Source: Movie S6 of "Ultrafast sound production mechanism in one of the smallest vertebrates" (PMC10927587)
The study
The authors ask how males of Danionella cerebrum, a transparent freshwater fish 10 to 12 mm long, make their sounds, which are short pulses repeated in bursts. Groups of 3 to 4 untreated fish, including at least one male, swim freely in a small tank with a hydrophone; detected sounds trigger a high-speed camera.

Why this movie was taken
It shows one vocalising fish during one type of burst; another movie shows a burst with a different pulse rate. No stain or fluorescent marker is used. The view is from below, lit with infra-red light. Top: the fish, cropped, rotated and registered so that it stays in place, with a white line across the swim bladder. Bottom: the pixels along that line plotted against time (axis in ms), with a white waveform overlaid, apparently the hydrophone sound trace. Recorded at 5000 frames per second (0.2 ms apart), played 100 times slower. No scale bar.

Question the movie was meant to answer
Does the swim bladder change along the line during a burst of sound, and if so, where and when relative to the pulses?

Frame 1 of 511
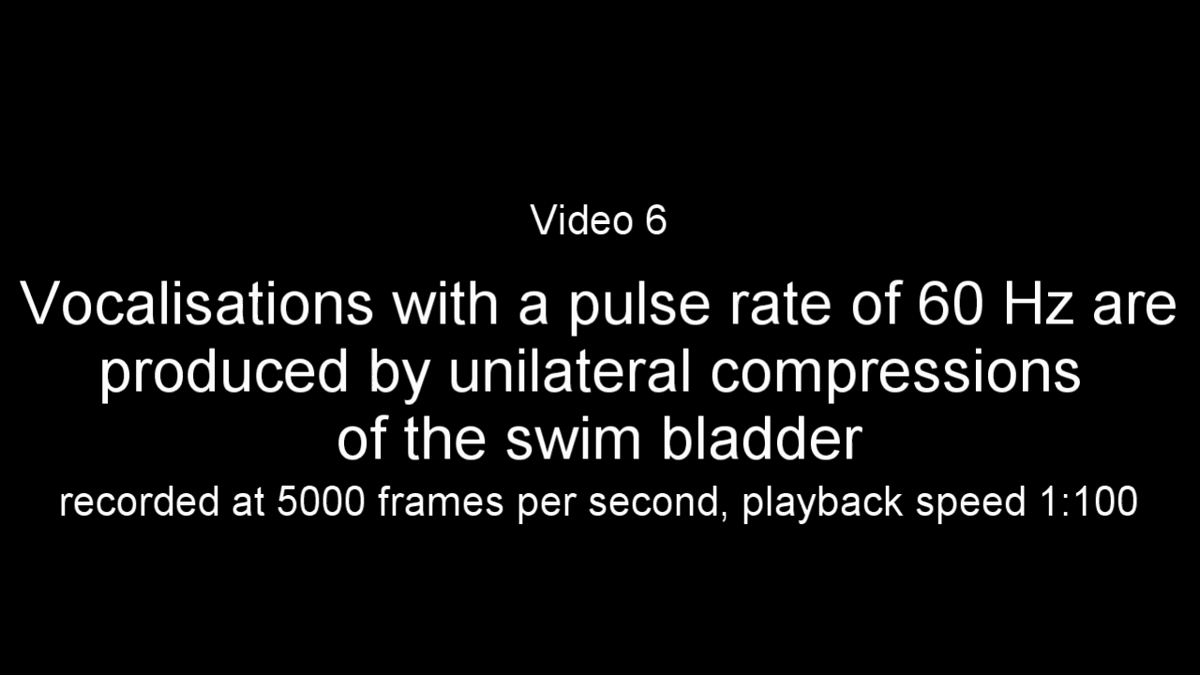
Male *Danionella cerebrum* use the gas-filled swim bladder as a sound source: gas is far more compressible than water or tissue, so a quick push on the bladder wall can radiate a pressure pulse. Anatomical work describes a male drumming apparatus beside the front chamber: a large muscle running from the Weberian skeleton to an enlarged fifth rib, and a conical cartilage, cupped by the muscle, that probably works like a drumstick on the bladder (PMC8460714). How the parts move is less certain from anatomy alone. The muscle could push the cartilage in directly, or it could pull the rib, load the cartilage and let it snap free, which would make the blow faster than muscle shortening. Motor neurons would set the pulse rate by timing each muscle's contractions, and by using one side or alternating between the two.

The fish's transparency lets the bladder wall be followed along a line while the hydrophone records the sound. At 60 Hz, pulses should come about 17 ms apart, or roughly 83 camera frames, leaving time to resolve each wall movement. If one side drives the burst, the same wall should dent with every pulse; alternating sides would dent opposite walls in turn.

No fish is visible yet, so its state is unknown. The opening card announces unilateral compressions at 60 Hz, which is the authors' conclusion and remains to be checked against the recording.

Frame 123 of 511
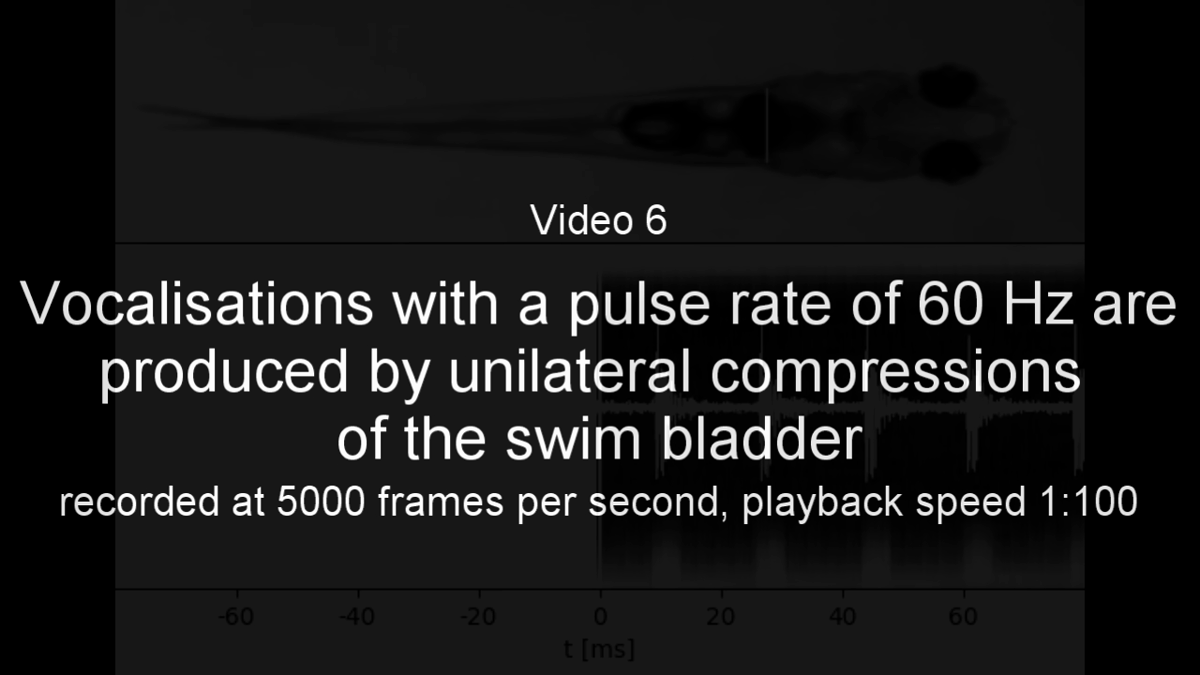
The male appears to drive this burst from one side: the same swim bladder wall gives way at every sound pulse, while the opposite wall stays nearly straight. Although still faint under the title, the recording shows five pulses about 17 ms apart, close to 58 Hz, which supports the card's rate. The clearest dents, near 44 and 61 ms, begin within about a millisecond of the sound and last roughly 4 to 5 ms, so the wall spends most of each cycle back at its resting position.

This pattern argues against left-right alternation and suggests that one drumming muscle is firing repeatedly. The abrupt dent fits a sudden cartilage strike, with gas pressure and wall elasticity probably restoring the bladder, but neither muscle nor cartilage is resolved. The line crosses the front part of the dark bladder behind the head, so movement elsewhere could be missed. Whether the wall moves just before the sound needs a clearer view.

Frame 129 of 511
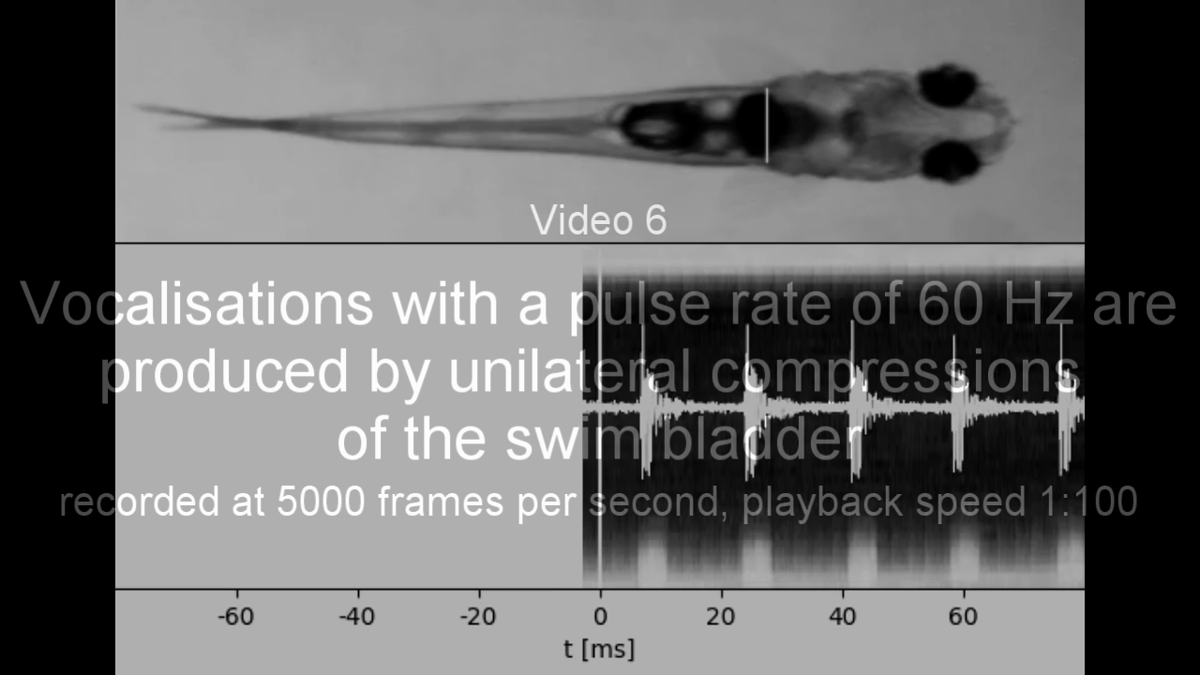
The male is in the quiet stretch just before his first displayed pulse. About 3 ms have passed, and the nearest pulse is now about 7 ms ahead of the zero line, which probably marks the moment shown in the upper view. His body holds its posture and the bladder keeps its outline. The five pulses plotted ahead are therefore still to come, not yet performed.

The clearer trace strengthens the one-sided reading, because all five pulses, about 17 ms apart, coincide with a dent in the same bladder wall. Each dent starts with the sharp sound peak or perhaps half a millisecond before it, then holds for about 4 to 5 ms. The wall's return brings no second pulse of similar size, so the rapid inward push is probably the main sound source, with the smaller ringing perhaps coming from the bladder or the tank. A sustained dent suggests that whatever pushes the wall stays pressed against it briefly before withdrawing.

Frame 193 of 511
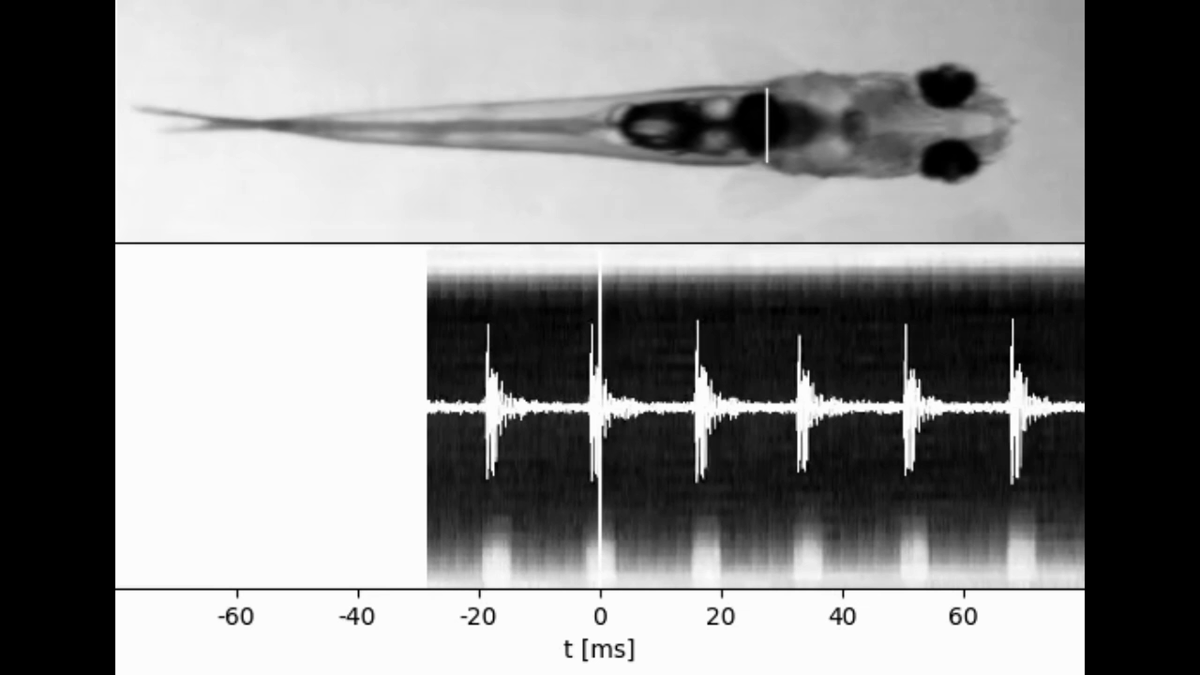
The male has now delivered two pulses about 17 ms apart, and at this moment the bladder is still compressed from the second: its sound peaked a little over 1 ms ago, and the dent lasts another 2 ms or so. Both times the same wall gave way while the opposite wall held its place, so the bladder is squeezed locally rather than shoved sideways. The flank just outside the dented wall draws in with it, by only about 1% of body width, while the tail and the rest of the trunk show no matching bend. This argues against swimming as the cause and suggests that the body wall, probably with the rib or muscle beneath it, moves as part of the strike.

The clear trace sharpens the earlier timing estimate: each dent begins roughly 0.7 to 1 ms before the sharp sound peak, several camera frames, so inward wall movement probably generates the pulse. The six plotted pulses have similar dents and steady spacing, as expected if one drumming muscle contracts and resets every cycle. The wall returns as abruptly as it yields, each taking about 0.6 ms, probably because whatever presses it withdraws quickly, yet that return still makes no comparable second pulse.

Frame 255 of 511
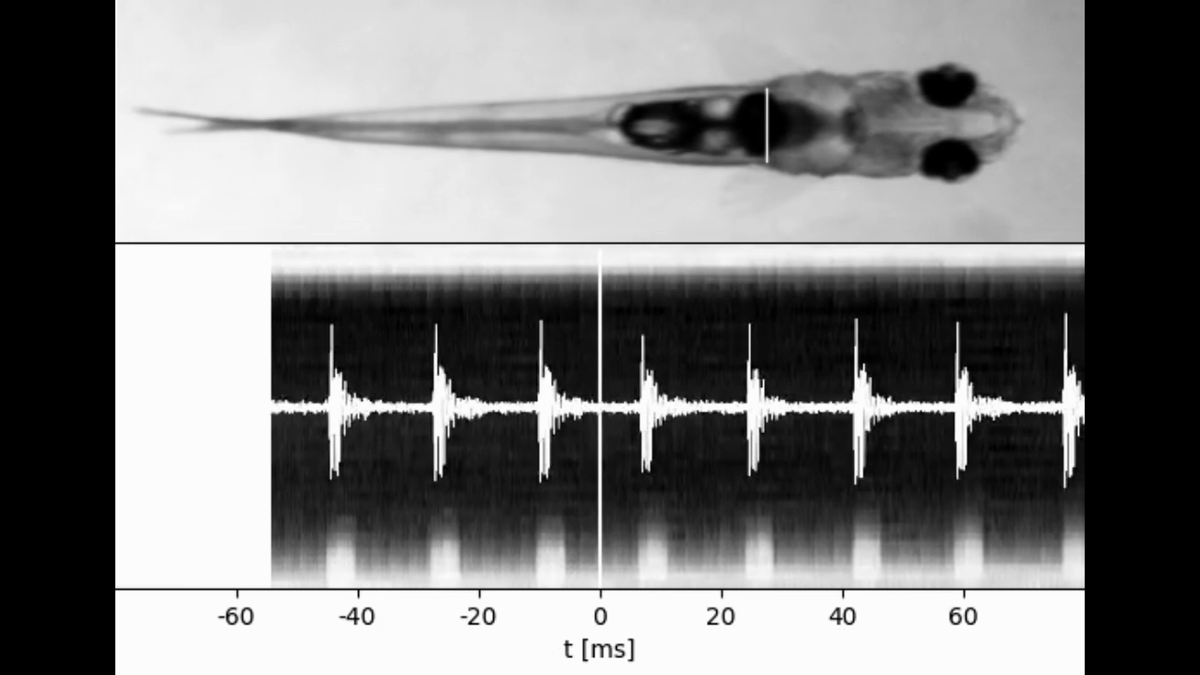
The male has completed one more cycle: over about 26 ms his bladder recovered from the second pulse, was compressed again on the same side for a third, and has now been back at rest for about 6 ms. The fourth pulse is still 7 ms away. The eight plotted intervals and pulses now average 17.3 ms apart, ranging only from about 16.7 to 18 ms, so a regular motor command probably paces one drumming muscle.

The resting phase is informative. For about 12 to 13 ms between dents, the struck wall shows no gradual inward creep, so any tension building before the next blow is probably held outside the bladder, in the rib and cartilage. That fits the proposed load-and-release mechanism, although a very fast, brief muscle pull could also leave the wall flat. The dent still begins about 0.8 ms before the sound peak; travel through a small tank would take only hundredths of a millisecond, so sound delay hardly accounts for this lead, though a synchronisation offset could.

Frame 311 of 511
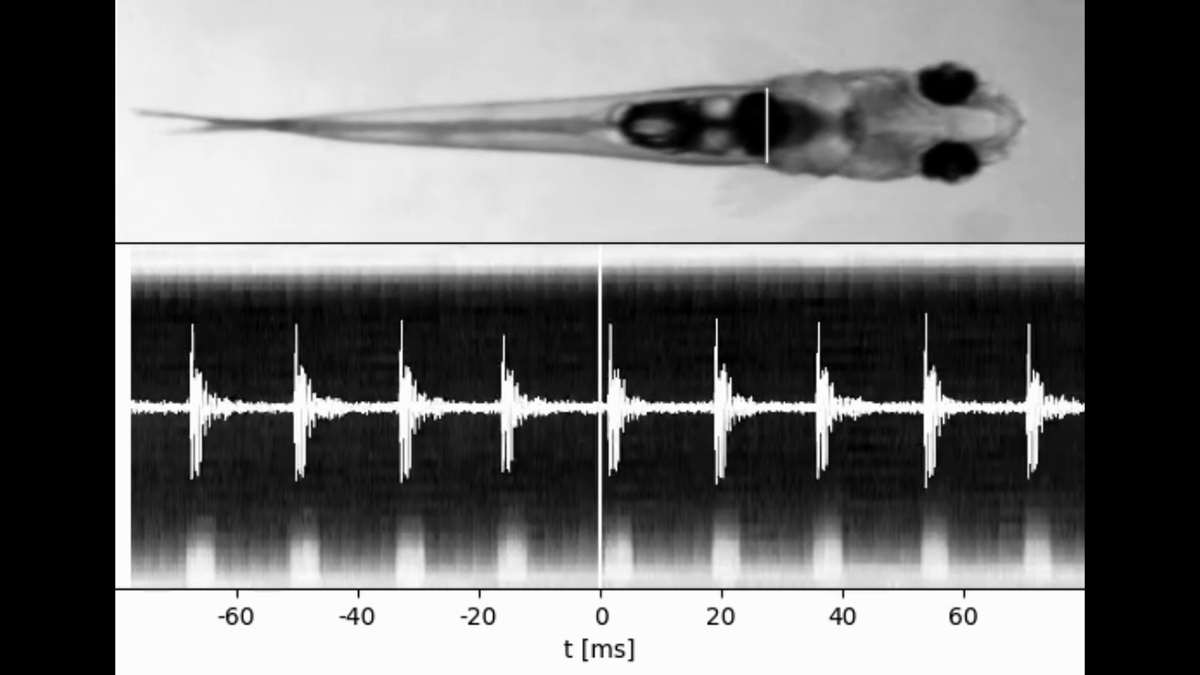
The male has fired a fourth time on the same side and is now on the edge of his fifth strike. Over about 23 ms the bladder wall gave way for the fourth pulse, stayed compressed for 4 to 5 ms and sprang back. The wall is still at rest now, but the next dent starts about half a millisecond ahead and its sound peak roughly 1 ms after that, so movement again leads sound. Nine plotted pulses now average 17.3 ms apart, with no switch of side and no progressive slowing, so the drumming muscle shows no sign of fatigue over this stretch.

Strength varies more than the rhythm does: the fourth pulse's first peak is some 15 to 20% lower than its neighbours', and its opposite-going peak is lower too, while its dent is at least as deep and as long. Loudness therefore does not simply follow how far the wall moves. It may depend on how fast the wall is struck: the fourth dent takes about 0.8 ms to form, among the slowest of the nine, but the second is nearly as slow and not quiet, so this remains a guess. Coarse sampling of a sharp peak is a weaker explanation, since both directions of the wave are reduced.

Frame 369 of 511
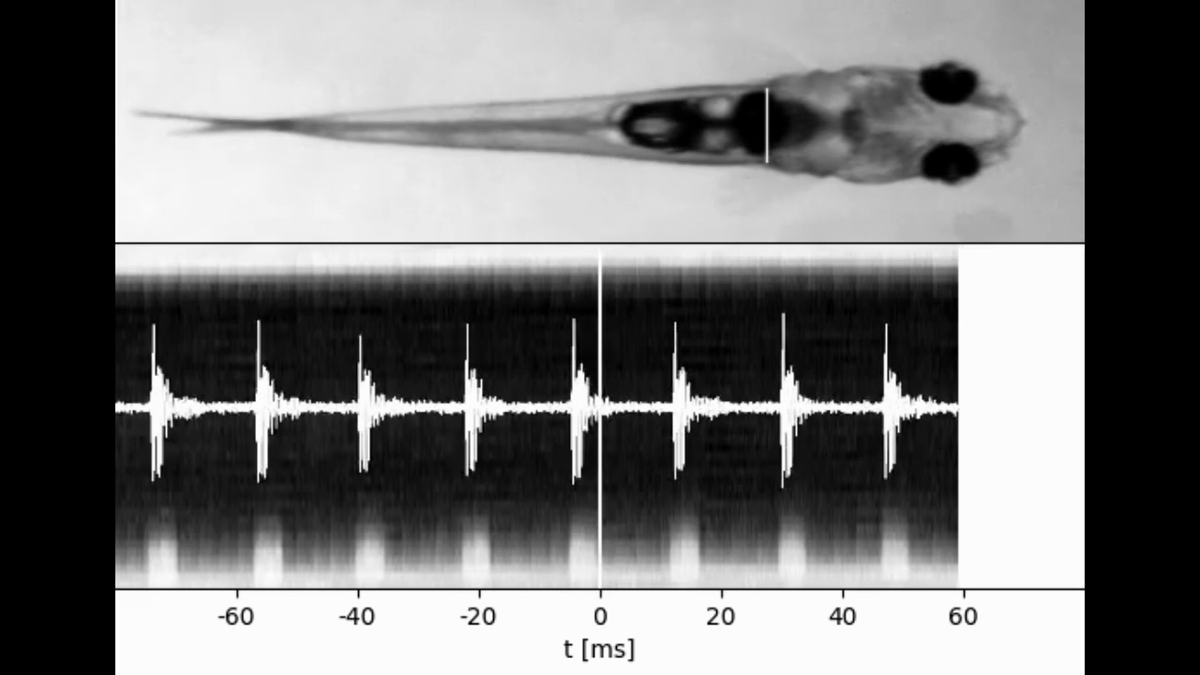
The male has delivered his fifth and sixth pulses on the same side in about 23 ms, and his bladder has just recovered from the sixth. That dent began about 5 ms ago, slightly before its sound peak, and cleared within the last millisecond, while the opposite wall again stayed in place. The quick return to rest leaves some 12 ms before the next blow, enough for the presumed muscle, rib and cartilage to reset.

The softer fourth pulse was an isolated dip: the fifth and sixth are back near the earlier level, and the pulses plotted ahead do not decline. This argues against fatigue or gradual loss of bladder gas, and suggests small variation from strike to strike, or in sampling the peak.

The recording ends about 12 ms after the ninth pulse, before a tenth would be due. The male may therefore have continued, so neither the full burst length nor a later change of side can be judged.

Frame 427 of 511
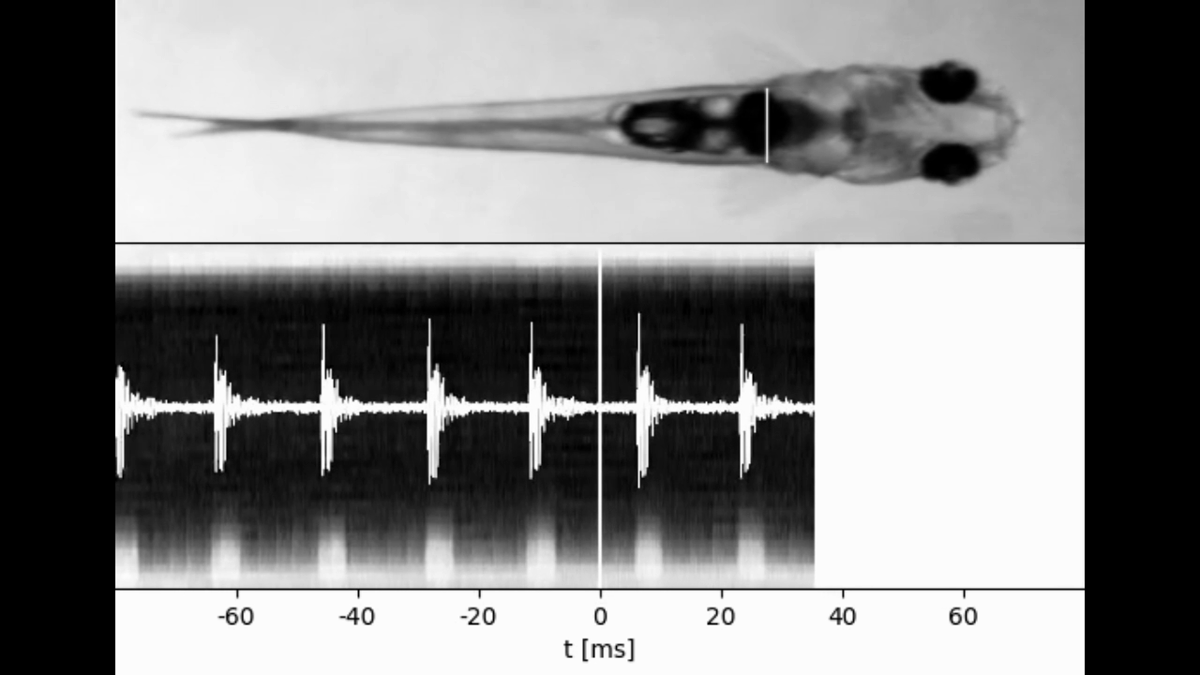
The male has struck the same side of his bladder a seventh time, and the wall has now been back at rest for about 7 ms, with the eighth strike due in about 6 ms. The flank outside the struck wall again drew in with the dent and recovered, while the opposite bladder wall stayed in place. The second drumming muscle therefore delivered no visible strike, although a contraction too weak to dent the wall would not be seen here. The bladder is compressed for only about a quarter of each cycle, which probably leaves the muscle most of its time to relax and reload.

The cycle lengths offer a weak hint about that reset. The eighth pulse, the tallest plotted, follows one of the longest gaps (nearly 18 ms), while the soft fourth follows a short one (about 17 ms). Longer recovery might allow a harder blow, but the fifth and seventh reach nearly equal peaks after different gaps, so chance variation or peak sampling explains this just as well.

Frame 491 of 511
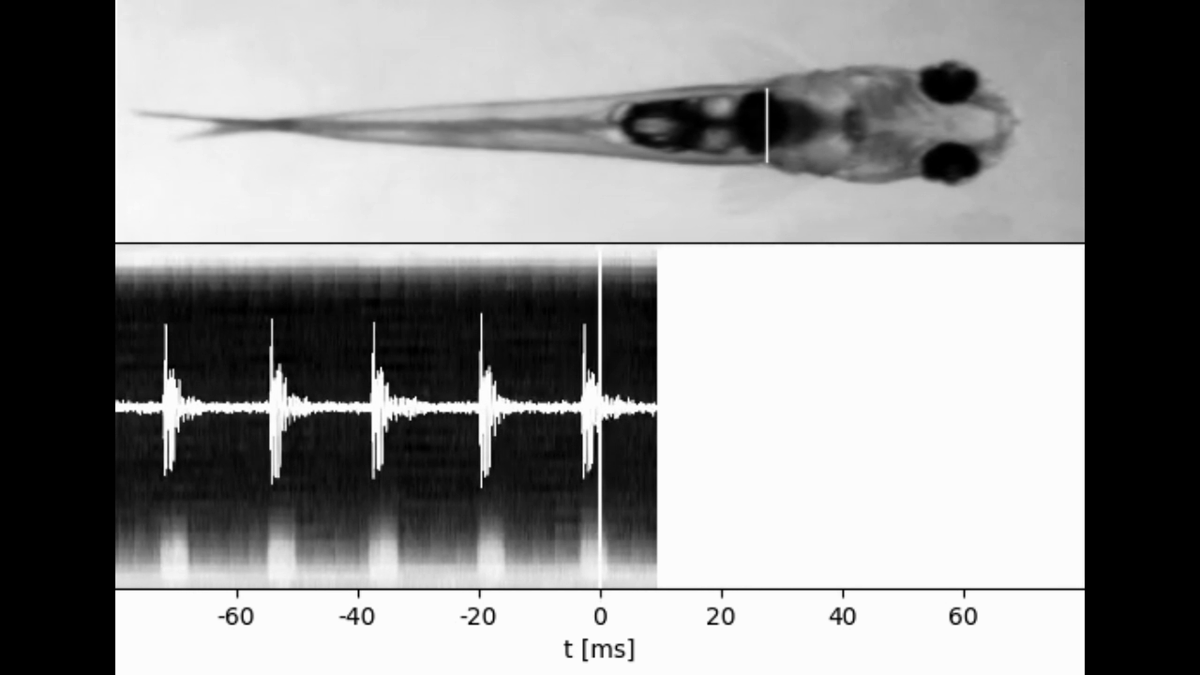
The male has completed his eighth strike and is now within his ninth, with the same side of the bladder still compressed. The ninth sound peaked nearly 3 ms ago, and the wall springs back about 1 ms from now. Both dents push in by about 7 to 8% of the bladder's width along the line, though the blurred edge makes this approximate, and the opposite wall again stays put. All nine plotted pulses therefore have a one-sided dent, as expected if one drumming muscle drives the burst while its partner stays silent or too weak to show.

The ninth pulse weakens my hint that longer recovery gives a harder blow: it follows a gap of about 17 ms, like the soft fourth, yet regains the usual height. Strike-to-strike variation or peak sampling remains the simpler explanation. Only about 9 ms of quiet recording lie ahead, so whether the burst ends here stays unknown.

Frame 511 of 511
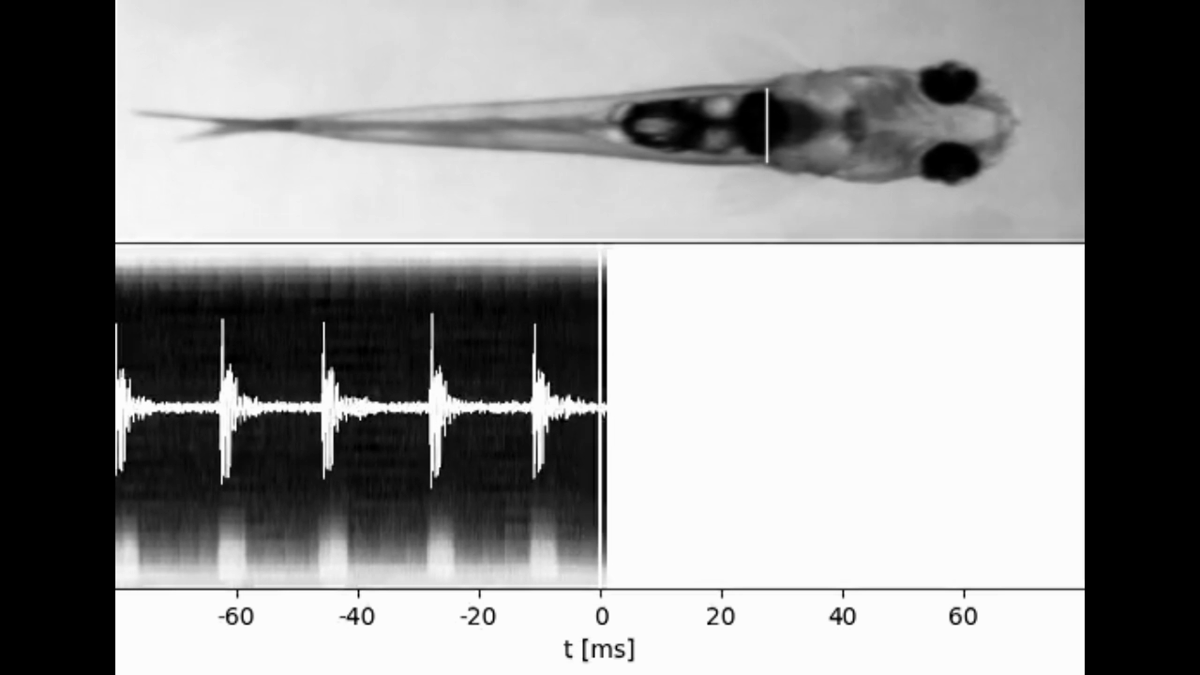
The male's bladder has sprung back from the ninth strike and rested for about 7 ms, with no new dent or pulse. This silence is no sign that the burst has ended: the recording stops about 1 ms ahead, while a tenth strike at the same rhythm would be due in roughly 6 ms.

The burst answers the question within its limits. One side of the front bladder dents at every pulse, beginning about 0.8 ms before the sound peak and lasting 4 to 5 ms, and the flank outside it draws in with it. The opposite wall shows no movement in step with the pulses, only a slow drift over the whole burst, probably a slight roll of the fish. Nine pulses averaging 17.3 ms apart give about 58 Hz, so the opening card's claim holds.

Averaged over the nine strikes, tissue just ahead of the dented wall darkens slightly in the last 2 to 3 ms before each dent, and the flank at the same level on the other side draws in by well under 1% of body width. This may be a drumming muscle tensing before the blow, with the body twisting slightly or the partner joining weakly. One muscle driving cartilage into the wall remains the simplest explanation, but neither muscle, rib nor cartilage is resolved.

